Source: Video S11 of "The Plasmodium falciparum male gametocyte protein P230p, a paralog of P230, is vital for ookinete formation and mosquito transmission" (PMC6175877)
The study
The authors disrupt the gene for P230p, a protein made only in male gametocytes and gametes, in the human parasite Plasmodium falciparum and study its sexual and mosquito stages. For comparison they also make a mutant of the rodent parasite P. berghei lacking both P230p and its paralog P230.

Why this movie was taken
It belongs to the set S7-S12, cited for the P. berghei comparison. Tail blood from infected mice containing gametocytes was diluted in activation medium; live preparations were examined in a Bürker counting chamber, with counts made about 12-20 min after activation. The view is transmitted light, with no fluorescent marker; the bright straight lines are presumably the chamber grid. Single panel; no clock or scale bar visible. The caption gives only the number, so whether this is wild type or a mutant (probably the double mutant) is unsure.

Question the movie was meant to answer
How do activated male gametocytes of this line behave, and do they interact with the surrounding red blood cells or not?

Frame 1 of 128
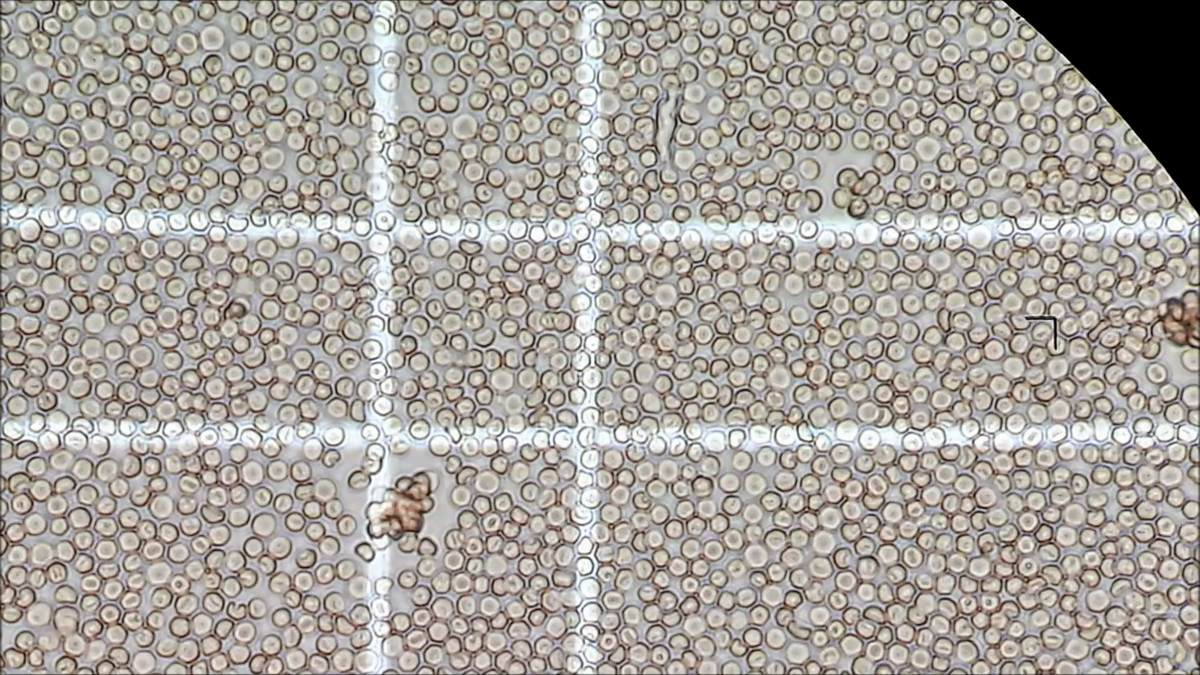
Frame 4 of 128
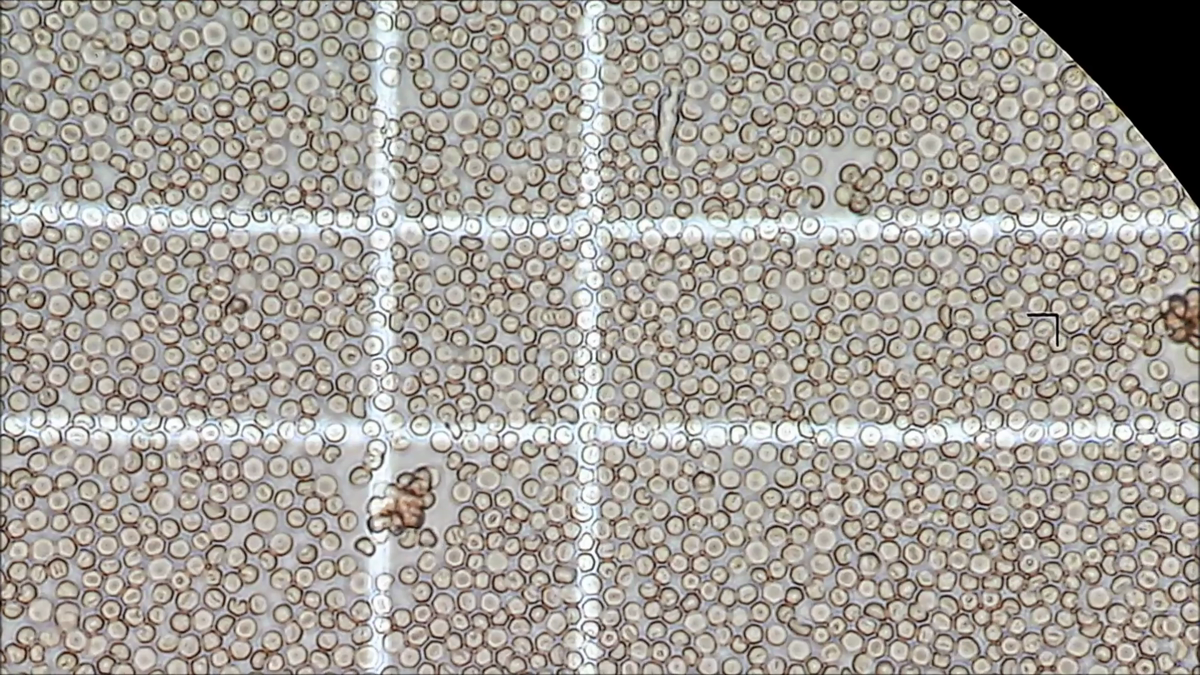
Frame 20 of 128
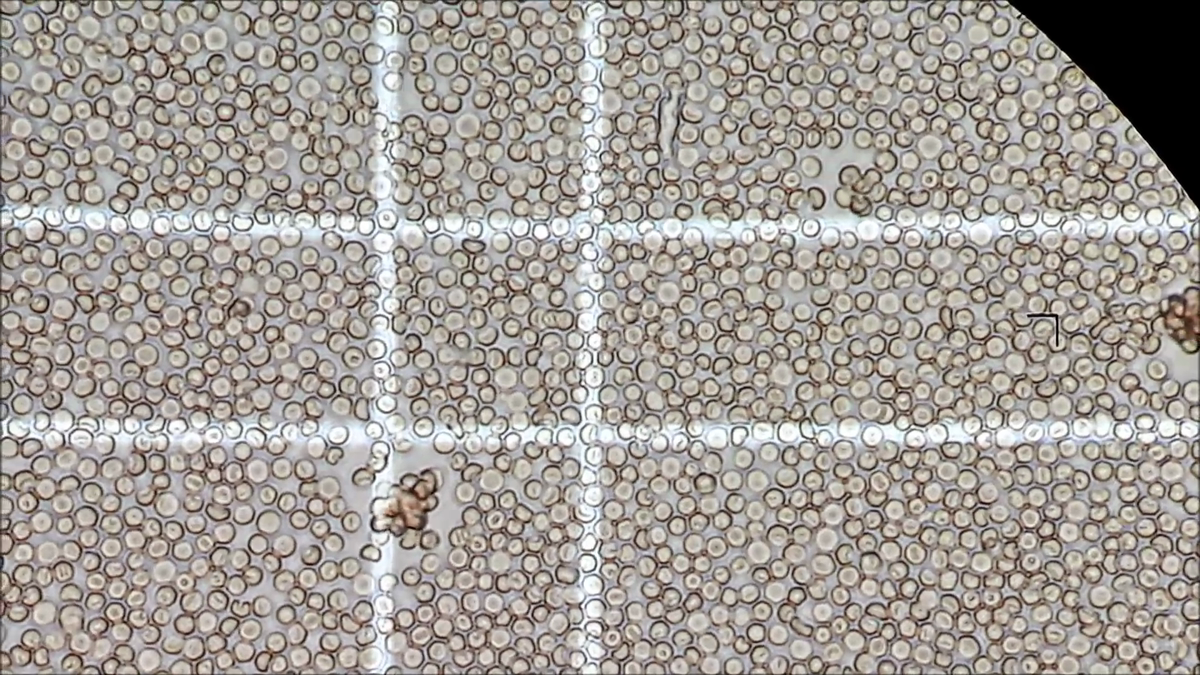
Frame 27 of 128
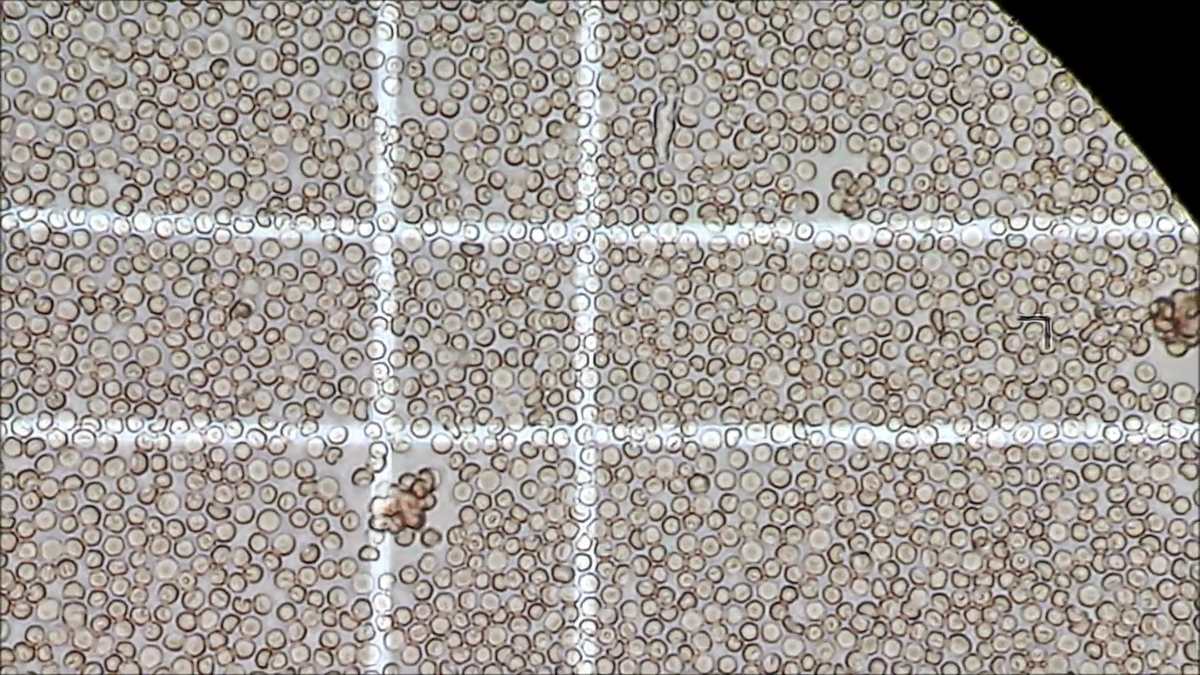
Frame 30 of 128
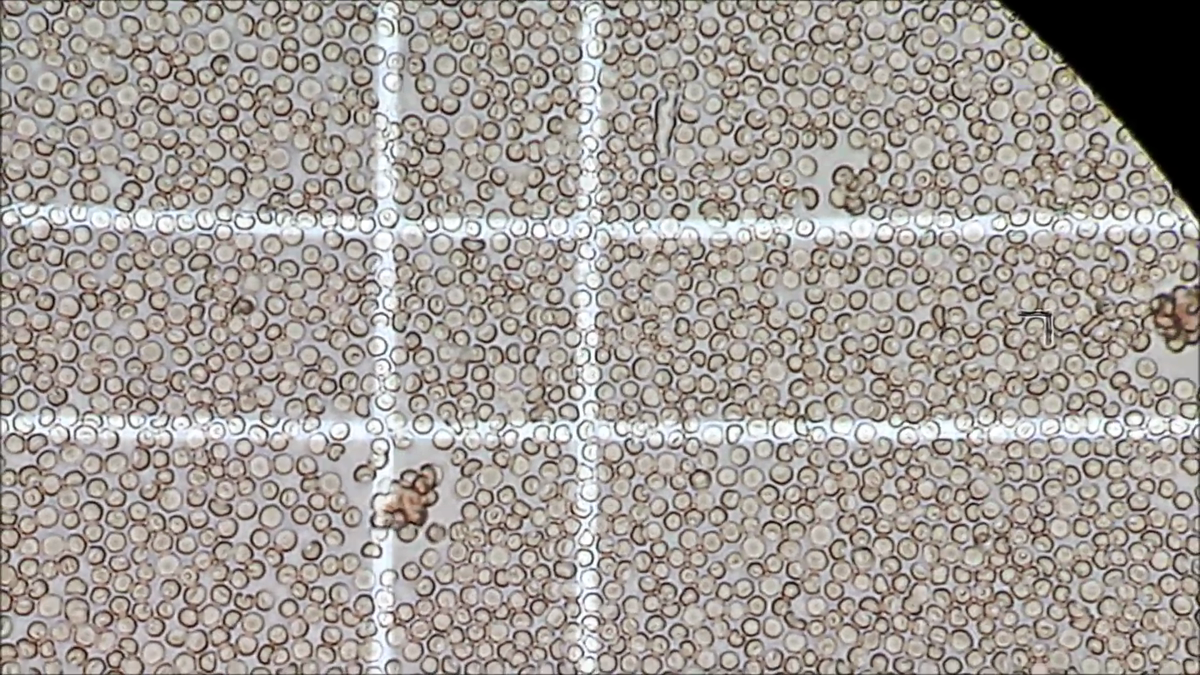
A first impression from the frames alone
Small rosette keeps rearranging from within but neither gains nor loses a cell. Seen: the overlaps of the central and lowest cells differ repeatedly between sampled frames (for example 59, 75, 85, 98, 108, 120, 124, 128). The number of cells stays about the same and the nearby layer stays in place. Known: wild-type male gametes bind red cells and move them in exflagellation centres. Inference: an attached, beating male drives the motion. If this is the double mutant, binding survives loss of both P230 and P230p. The closed membership is notable because free cells lie within about one cell width. Binding sites may be saturated, or capture may be limited to an early window.

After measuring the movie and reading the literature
Small beating cell cluster is an ordinary exflagellation centre
A knot of about six or seven red blood cells twitches while its neighbours stay still, as expected if a beating malaria male is stuck inside it, which the paper already reports for these mutants.

When malaria parasites reach a mosquito, male gametocytes burst into thrashing gametes. Many bind nearby red blood cells and drag them into a knot called an exflagellation centre. The first reader saw a small rosette in Video S11 that kept rearranging with the same cells, and asked whether an attached male drives it and why it captures no more.

The decisive tests of cause cannot be run here: there is no non-activated blood, no male with blocked beating, no label and no clock. What is seen is the motion. After registration on the surrounding cells only, the rosette changes about 2.5 times as much per frame as its neighbours. All six tracked rosette cells move more per frame (median 0.34-0.52 px) than all ten nearby cells (0.14-0.22 px), and the lowest and central cells move most. This lasts the whole clip, so contrast jumps and drift do not explain it.

It also repeats. In five sister movies, 13 of 13 clumps moved above their surroundings (1.22-3.42 times), while 15 of 15 non-clump places, including overlapped cells, stayed at background (0.75-1.10). Against this, the large clump in S11 itself is only slightly above background (1.12-1.23), so activity varies between clumps. An attached beating male remains the simplest cause of the rosette's motion, but it is inferred: no flagellum is resolved.

Membership was judged by eye. No rosette cell clearly joins or leaves. This is not special: four clumps examined in S7, S10 and S12 also look stable. One cell at the edge of the large S11 clump separates midway, and that clump holds clearly more cells, so six or seven is not a common ceiling. Two free cells beside the rosette tilt late, within the spread of controls. Saturated binding sites or an early capture window are compatible with this but untested.

The paper reports the main point. It states that the P. berghei double mutant lacking P230 and P230p forms exflagellation centres at wild-type levels, cites Videos S7-S12, shows a similar rosette in Fig. S2c and scores the line +++ in Table S4. Its Discussion already infers that other factors bind red cells. The nearest earlier paper opened, PMC2851734, shows the same for the P230 single mutant and defines a centre by more than four tightly associated red cells. That S11 is the double mutant is inferred from its order and likeness to S12, not stated.

This is a confirmed, ordinary example of what the movie was taken to show. Only the membership note is unreported in the passages read, and it is thin.

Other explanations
1. Passive clump moved by drift, flow or display changes: about 3%. Against: neighbours under the same registration move less than half as much and 15 of 15 non-clump places, including overlapped cells, stay at background. For: no non-activated clump is available, and the large S11 clump is only weakly above background.
2. A released, free gamete rather than an intact exflagellating male: about 4%. For: free P. berghei gametes lacking P230 attach to and deform red cells. Against: six or more tightly held cells fits a centre better.
3. Saturated binding sites, or an early capture window, as the reason for closed membership: untested, under 10% as anything this movie shows. Against a common ceiling of six or seven: the larger S11 clump holds clearly more cells. Compatible with it: no clear gain in 6 of 6 clumps inspected. A simpler account is a settled, packed layer and a short clip.

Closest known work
PMC6175877 (opened): nearest; reports centres in this movie set, including the double mutant. Not given in the passages read: tracked cell motion or membership.
PMC2851734 (opened, passages): P. berghei lacking P230 forms centres in 72-90% of exflagellating males versus 76-92% in wild type, defines a centre by more than four tightly associated red cells, and describes gametes deforming red cells. Differs: single mutant, no membership tracking in the passages read.
PMC4150949 (not opened, abstract): glycolysis powers microgamete motility.
PMC8853644 (not opened, abstract): live imaging of P. falciparum male gamete formation.
What is left as new: only a descriptive note that one small rosette kept its cells for 128 frames.

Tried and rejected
The idea that membership is unstable in other clumps was dropped: closer views of S10 and S12 showed no clear gain or loss. The one exception is a cell touching the edge of the large S11 clump that separates by about frames 56-64; it may only have been a neighbour.
The third S11 clump is cut off by the image edge, so its membership cannot be judged; its motion score, 1.51, is also affected by the edge.
Whole-frame registration was too weak away from the rosette, so a local affine fit was used. The first registration script failed and the first crop missed the rosette. Autocorrelation found no beat period. Late recruitment of two tilting free cells was not supported. The fixed-window clump score under-read the large S11 clump (1.12); a larger window gave 1.23, still weak. The same simple score gives 1.81 for the rosette, less than the 2.5 from the affine fit.

